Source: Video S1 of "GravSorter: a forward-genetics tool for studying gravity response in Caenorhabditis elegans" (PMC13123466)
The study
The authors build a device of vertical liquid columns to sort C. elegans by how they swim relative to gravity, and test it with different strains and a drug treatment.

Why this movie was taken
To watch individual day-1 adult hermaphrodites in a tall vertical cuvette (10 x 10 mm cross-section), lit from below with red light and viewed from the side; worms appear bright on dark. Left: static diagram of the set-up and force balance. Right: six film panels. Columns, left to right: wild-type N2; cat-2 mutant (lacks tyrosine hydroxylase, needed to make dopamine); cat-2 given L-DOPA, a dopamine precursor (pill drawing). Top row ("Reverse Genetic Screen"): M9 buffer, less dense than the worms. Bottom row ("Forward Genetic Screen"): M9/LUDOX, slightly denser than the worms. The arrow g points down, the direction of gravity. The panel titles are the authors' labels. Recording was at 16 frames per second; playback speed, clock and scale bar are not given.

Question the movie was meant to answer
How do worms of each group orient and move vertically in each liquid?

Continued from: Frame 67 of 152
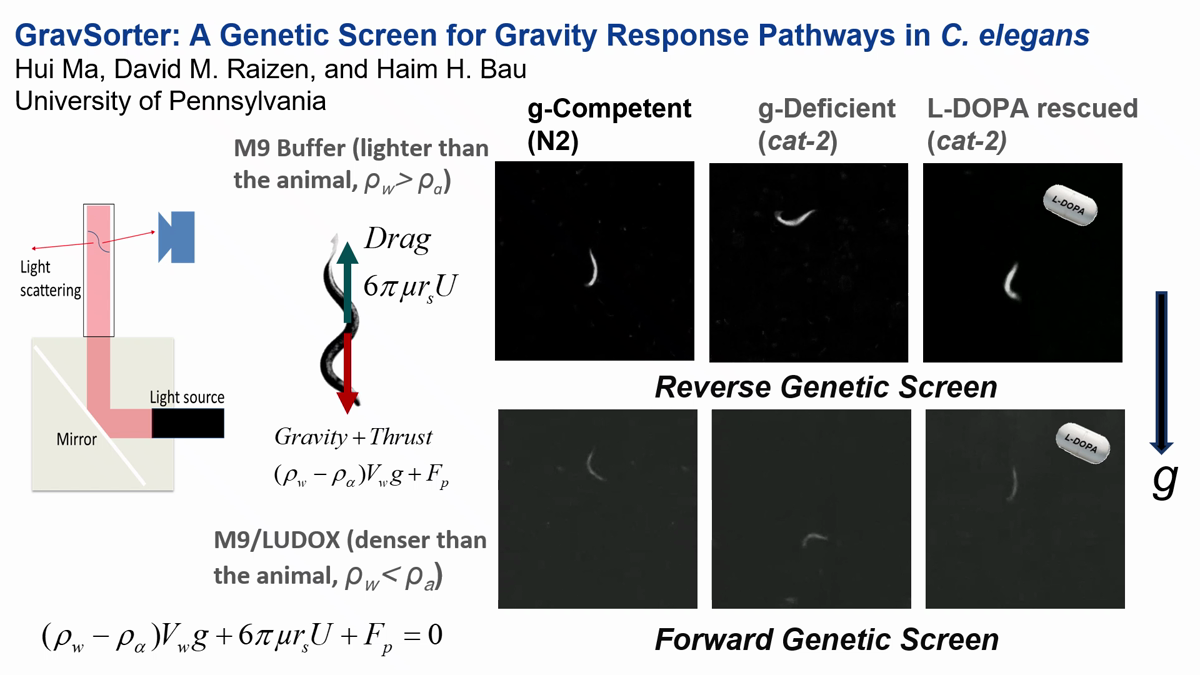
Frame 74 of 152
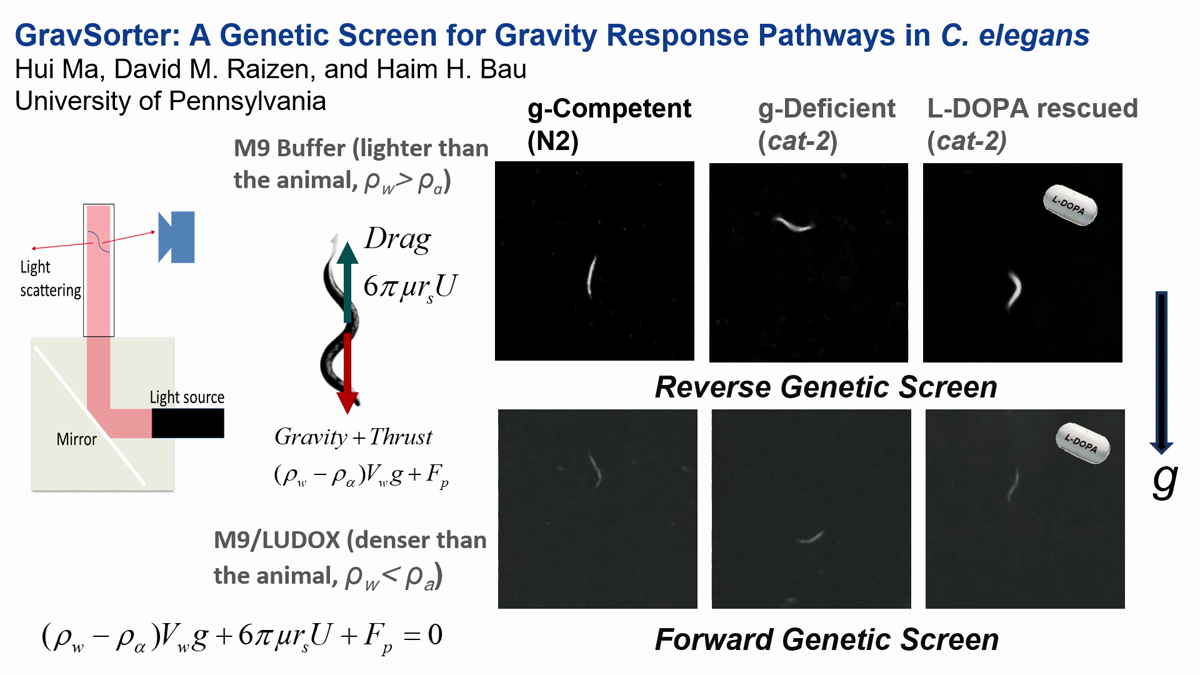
The cat-2 worm in M9 also makes a deep fold, as its LUDOX counterpart did earlier. Its U tightens into a nearly closed C, then springs open into an S. The end I tentatively called the head now bends the other way while the old dip remains toward the opposite end, so the wave still travels in the same direction. The fold may be a failed turn or just a strong stroke: the opened body tilts slightly but remains mostly across gravity.

Beside it, the wild-type and L-DOPA-treated worms reverse curvature near vertical and move lower. The treated worm again bends first at its lower end, supporting the head-down reading.

In LUDOX, the treated worm deepens its bow before its lower end turns the opposite way, with the old bend persisting above. Alignment and wave direction thus suit downward swimming, and its progress agrees: it gains only a little here, but is now more than half a body length below its start. The wild-type worm reverses curvature there and has come down about one body length since the start. The cat-2 worm goes from arch through S to a tilted, shallow U at almost the same height.

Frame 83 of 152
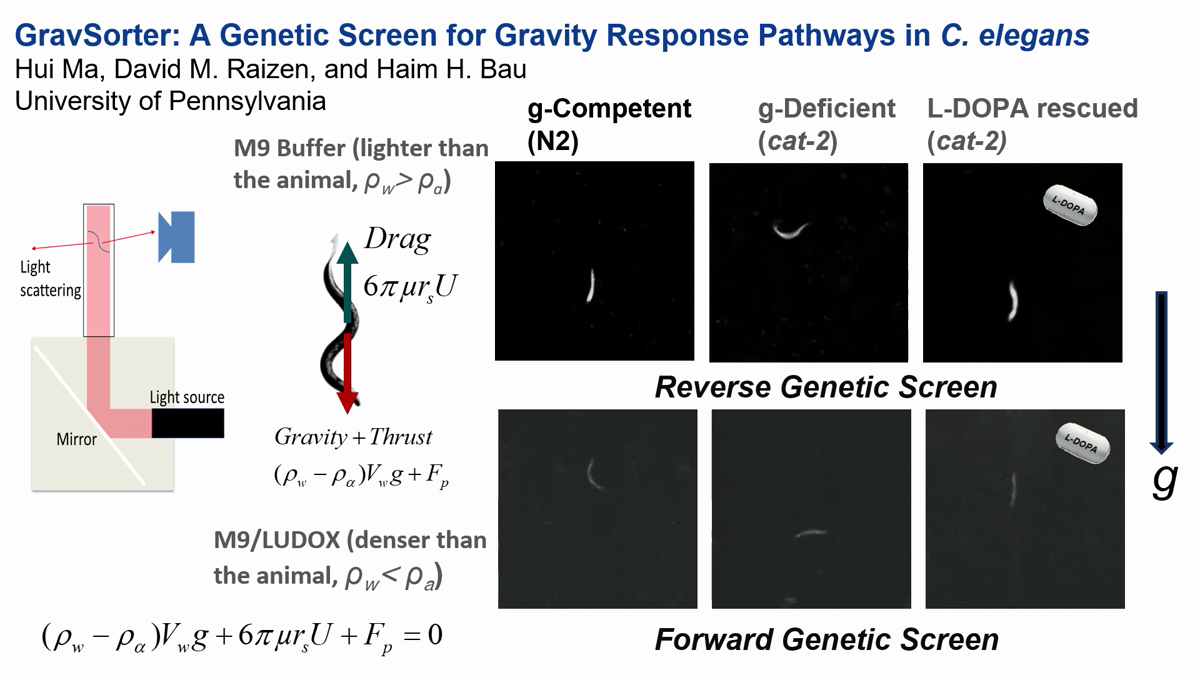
The cat-2 worm in M9 loses the slight tilt left by its fold, so the fold did not produce a lasting turn. Its S becomes an arch, then passes through another S into a U across gravity. The same end starts the new dip while the old arch remains toward the other end, so the wave keeps its direction. The worm moves about a tenth of a body length sideways toward that leading end, continuing a drift of about two-thirds of a body length since the start, and sinks somewhat farther. Its strokes do propel it, but along the horizontal.

The L-DOPA-treated worm beside it also bends to both sides, but near vertical, and descends roughly a quarter of a body length. The wild-type worm descends almost as far.

In LUDOX, the wild-type and treated worms complete about half a stroke, at the same slower rhythm they have kept from the start; this points to the liquid rather than to dopamine. The treated worm's lower bend spreads upward, supporting head-down swimming, and it gains slightly in depth. The wild-type worm descends about a sixth of a body length against buoyancy; the cat-2 worm flattens from a U into a shallow arch and rises by a similar amount.

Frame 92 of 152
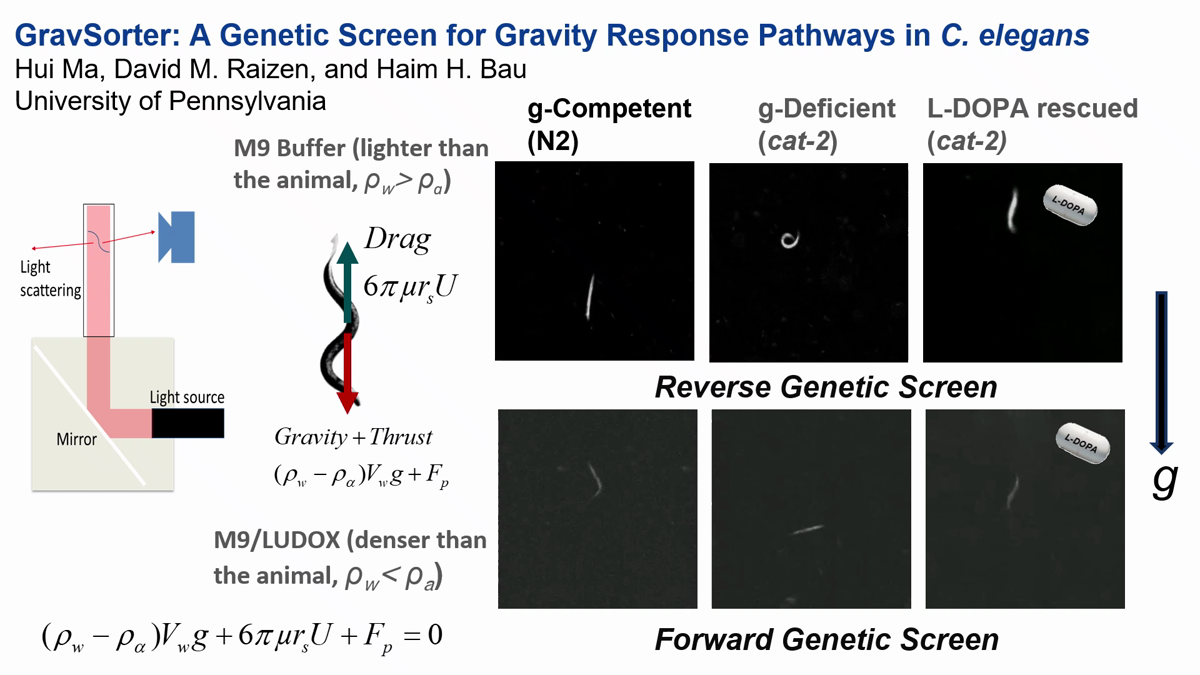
The cat-2 worm in M9 stops its regular beat and curls into a coil. The end that led its earlier bends tucks in first, the U closes into a C, and the C tightens until the ends nearly meet or overlap, with no reversal. Muscle along one side is probably staying contracted, as in the fold seen earlier in LUDOX, so its previous C may also have been more than a strong stroke. C. elegans uses deep bends to reorient, but while this worm is coiled it can make little directed thrust. Its sideways drift stops, yet it sinks about a fifth of a body length, close to what the wild-type worm descends.

The L-DOPA-treated worm in M9 straightens head-down and moves lower, then reappears about two body lengths higher in exactly its opening pose. Its clip has restarted, so this is not an ascent, and it has begun to replay strokes already seen.

In LUDOX, the treated worm bows and then opens into a slanted S, its lower end changing first, while the cat-2 worm deepens its arch and then straightens, still mostly across gravity. The treated and wild-type worms each gain about a tenth of a body length in depth, the wild type while reversing curvature; the cat-2 worm rises by about as much.

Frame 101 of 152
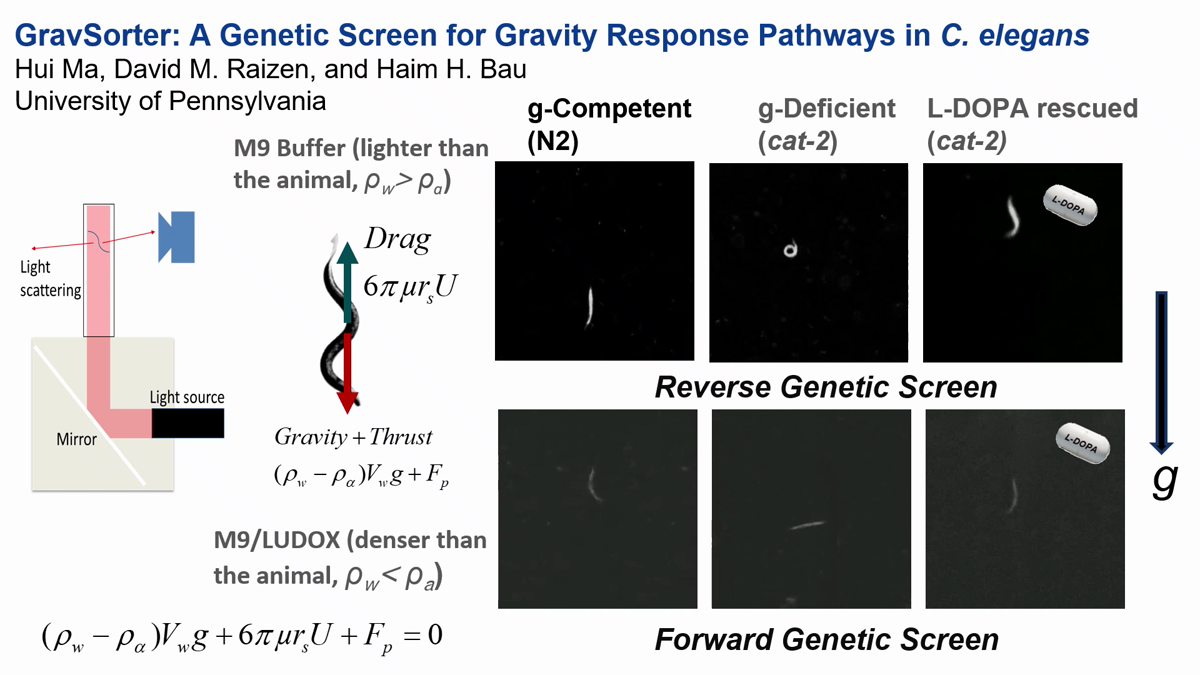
The coiled cat-2 worm in M9 now shows how fast an animal falls with little directed thrust. It tightens into a nearly closed ring and holds it without a reversal, so muscle along one side probably stays contracted. Yet it sinks steadily, roughly a fifth of a body length, at least as far as the wild-type worm beside it and faster than when it was swimming across gravity. Weight alone could thus explain much of the descent in M9, although a compact coil also meets different drag from an extended body.

The L-DOPA-treated worm there is repeating its opening strokes, so it adds no new evidence. The wild-type worm bends shallowly near vertical.

In LUDOX, the cat-2 worm looks straight, shortening and lengthening, probably as it bends toward the camera. It stays across gravity and keeps rising, as buoyancy would predict without downward thrust. The wild-type and treated worms reverse curvature near vertical and move lower, so they do more than resist that lift: they overcome it.

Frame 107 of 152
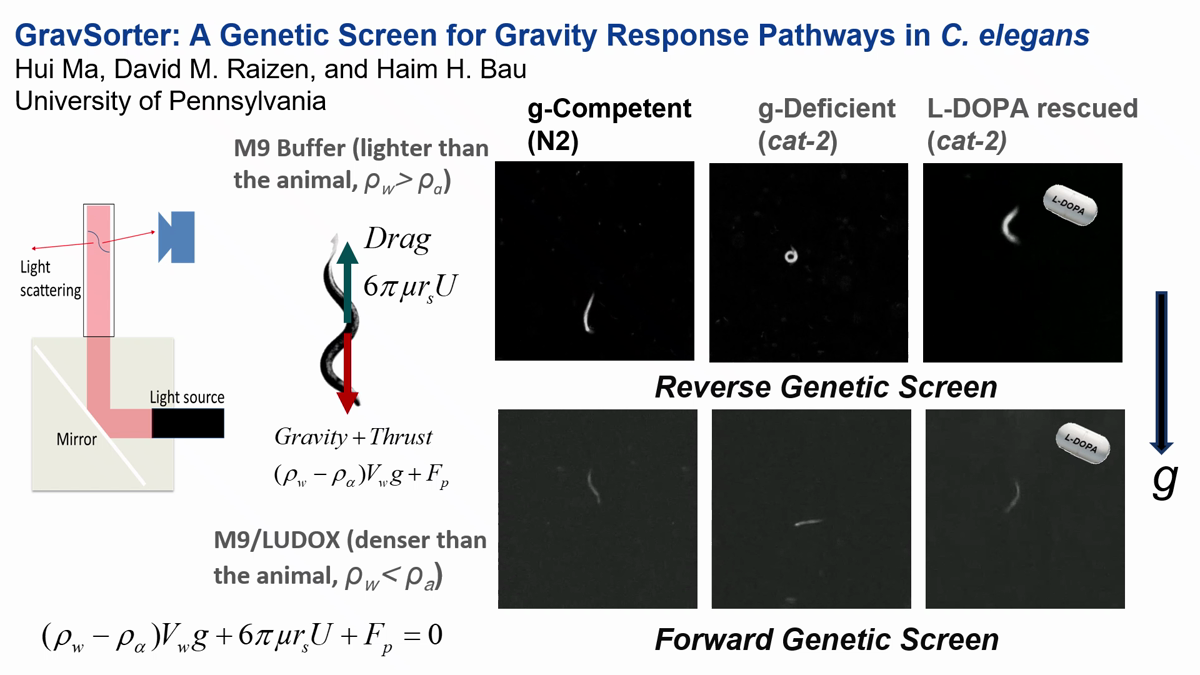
The cat-2 worm in M9 stays coiled while its wild-type neighbour keeps bending, so it has paused its swimming rather than just prolonged one stroke. One end projects past the closed ring, so the body overlaps itself, and nothing reverses. Probably the motor circuit keeps muscle on one side contracted. Whether low dopamine causes this is unclear: one animal cannot tell, and swimming C. elegans are known to stop at times and curl into an O or a 6 shape (PMC4102393). The ring sinks steadily, but only about half as far as the wild-type worm descends in this short interval, so weight need not account for all of that worm's progress.

The L-DOPA-treated worm there is still repeating strokes shown at the start of the movie.

In LUDOX, the cat-2 worm stays across gravity and rises again, strengthening the reading that buoyancy carries it. It shortens, probably by bending or turning toward the camera. The wild-type and treated worms relax their bows into shallow S shapes near vertical and edge lower, continuing a slow but steady descent.

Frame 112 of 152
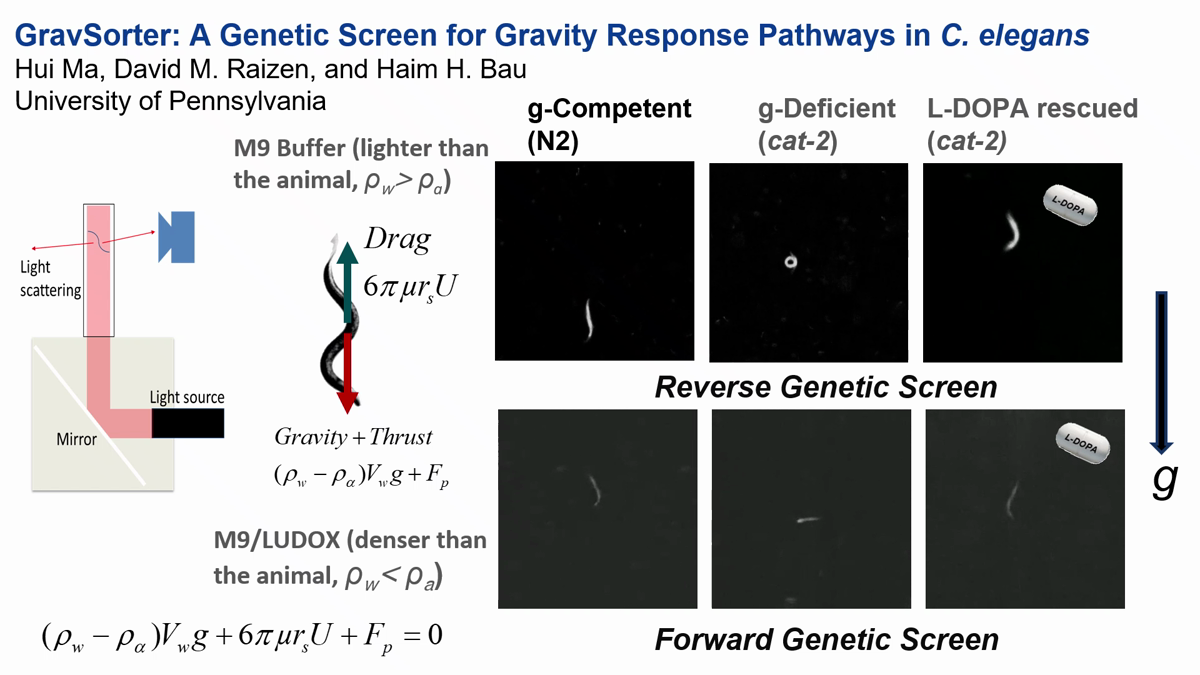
The cat-2 worm in M9 is still falling as a closed coil while the wild-type worm beside it keeps making strokes. Its ring holds its diameter, so one-sided contraction probably persists, but the coil is not static: one end still projects above, and the other, which tucked in first, begins to show below the ring as it slides round. The coil sinks about as far as the wild-type worm descends. Over this interval, thrust gives that worm no obvious gain in depth, though a compact coil probably meets less drag than an extended body. In M9, orientation therefore separates these animals better than descent.

The wild-type worm goes from a bow to an S, its lower half changing first, again fitting head-down swimming. The L-DOPA-treated worm there repeats strokes already seen.

In LUDOX, the treated worm's lower end also reverses while its upper bend persists, and it edges lower. The wild-type worm bows and gains a similar small depth. The cat-2 worm shortens across gravity, probably bending or turning toward the camera, and rises at the same slow rate as before, as buoyancy would predict.

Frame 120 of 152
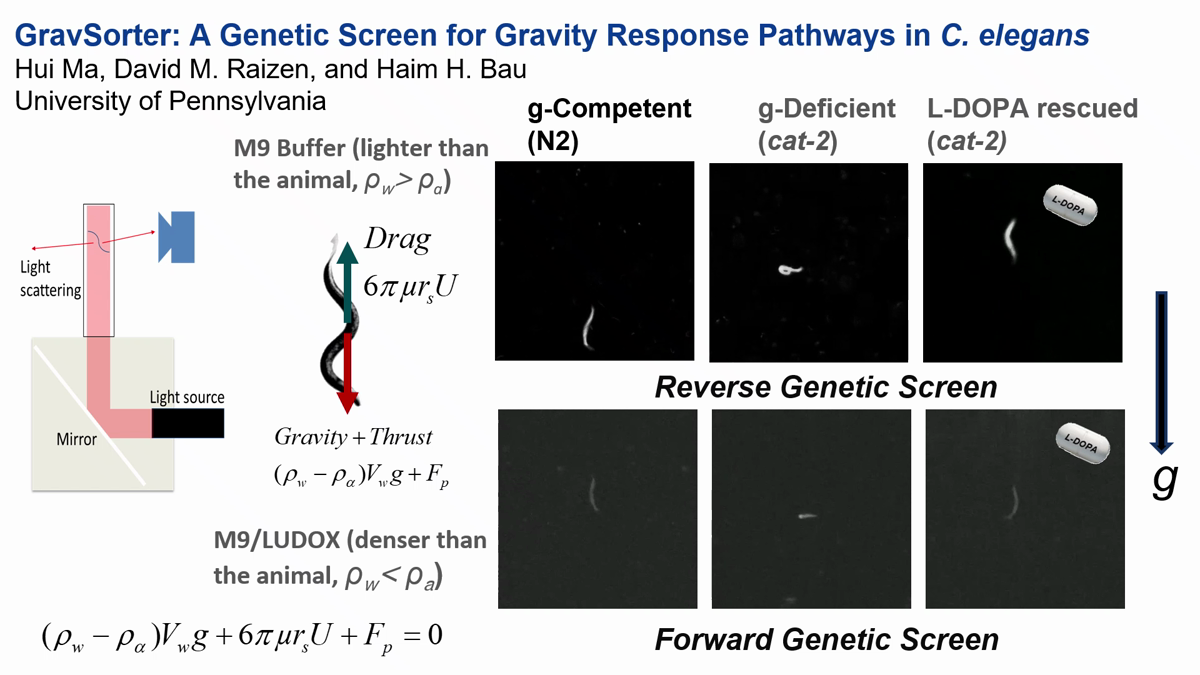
The cat-2 worm in M9 begins to leave its coil, so the long contraction was a reversible motor state rather than a rigid body. The end that tucked in first slides out past the far side of the ring and extends sideways, while the opposite end still projects for a moment; the ring then flattens into a narrow loop. That leading end started the worm's earlier bends and so is probably the head. It now points the other way along the horizontal, as when the head of a crawling C. elegans leads out of a deep turn. The coil thus looks like a turn that reverses the worm's heading, though overlapping body parts make the ends hard to follow. It does not point the worm downward. The worm sinks about as far as the wild-type worm descends.

The wild-type worm reverses curvature near vertical. The L-DOPA-treated worm in M9 repeats earlier strokes.

In LUDOX, the wild-type and treated worms straighten and bow the other way, each ending a little lower against buoyancy. The cat-2 worm stays short and horizontal and rises by about a tenth of a body length, again fitting passive lift.

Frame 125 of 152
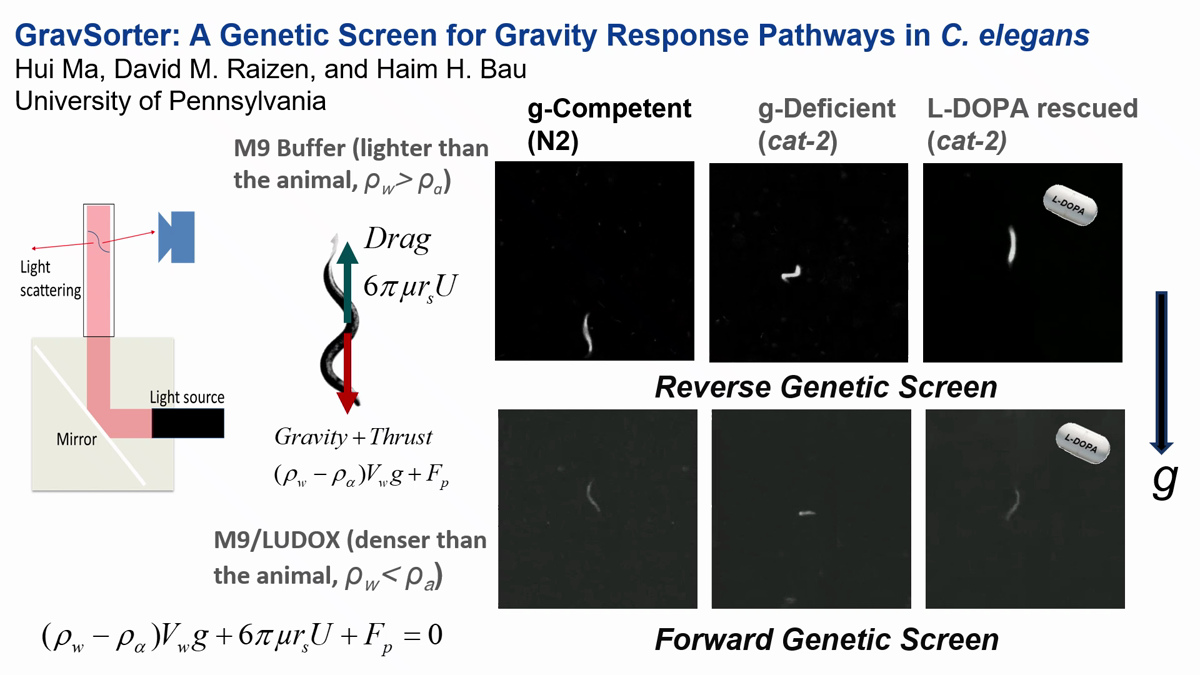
The cat-2 worm in M9 completes its exit from the coil by starting a bend the other way. The loop springs open almost at once into an S, and the end that slid out first curls upward while the opposite end stays hooked down, sharpening into a Z. Muscle on the contracted side has probably relaxed near that leading end, with the other side now shortening, so alternation restarts from the probable head. That end now lies on the opposite side from where it was before the coil, so the worm has probably turned round. It still lies mostly across gravity, so this was a reversal of horizontal heading rather than a downward turn, and it sinks only slightly.

The wild-type worm in M9 keeps beating near vertical and edges lower; the L-DOPA-treated worm there repeats earlier strokes.

In LUDOX, both vertical worms begin reversing at their lower ends and gain a little depth, fitting head-down swimming that slightly outdoes lift. The cat-2 worm stays short and horizontal, probably pointing partly toward the camera, and continues its slow rise.

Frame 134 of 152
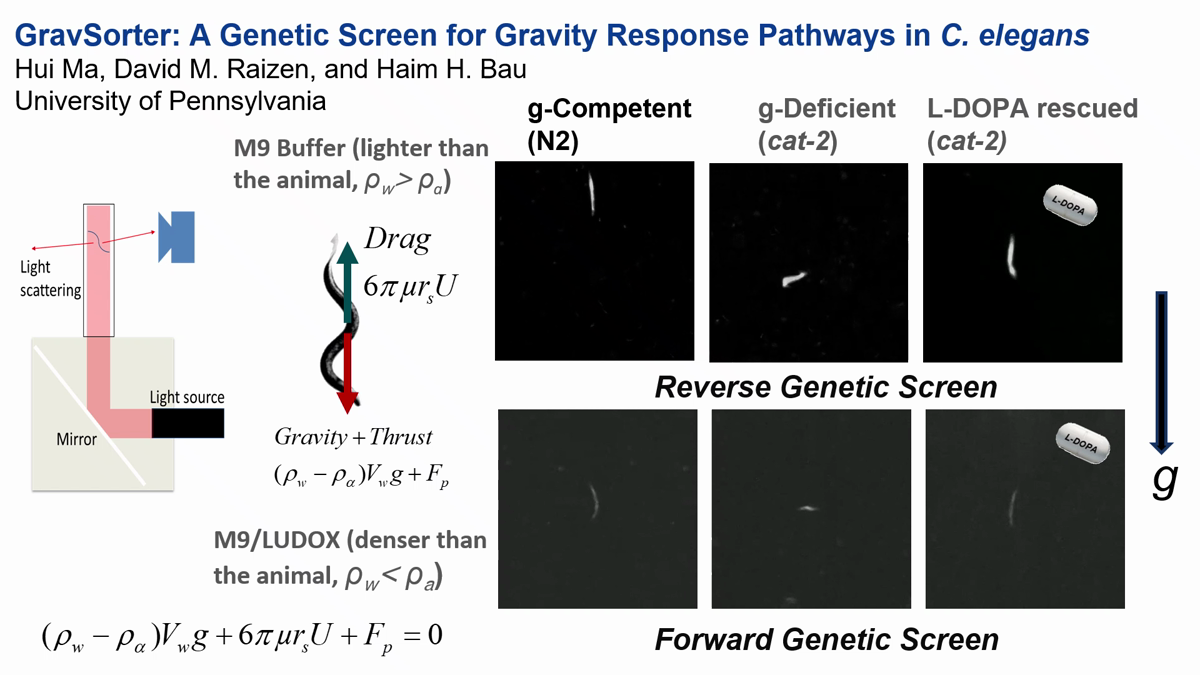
The wild-type worm in M9 reaches the bottom of its view, still near vertical, and then its clip restarts in its opening pose at the top, so the jump upward is not an ascent. It has descended more than three body lengths since the start, while the cat-2 worm, which also began high, is only a little past mid-height. I said orientation separates them better than descent; over the whole run descent differs too, as expected if thrust adds to weight, since earlier work found that settling speed depends only weakly on a worm's orientation (PMC8439010).

The cat-2 worm resumes bending after its coil, with deep bends. Its Z opens, the trailing end curls into a deep hook, and that hook then relaxes into an oblique S. Alternation is back, yet the axis stays mostly across gravity.

The L-DOPA-treated worm there repeats strokes already seen.

In LUDOX, the cat-2 worm rises a little more and forms a faint arch, supporting passive lift. The wild-type worm goes from S to bow and moves slightly lower; the treated worm reverses curvature and gains about half as much.

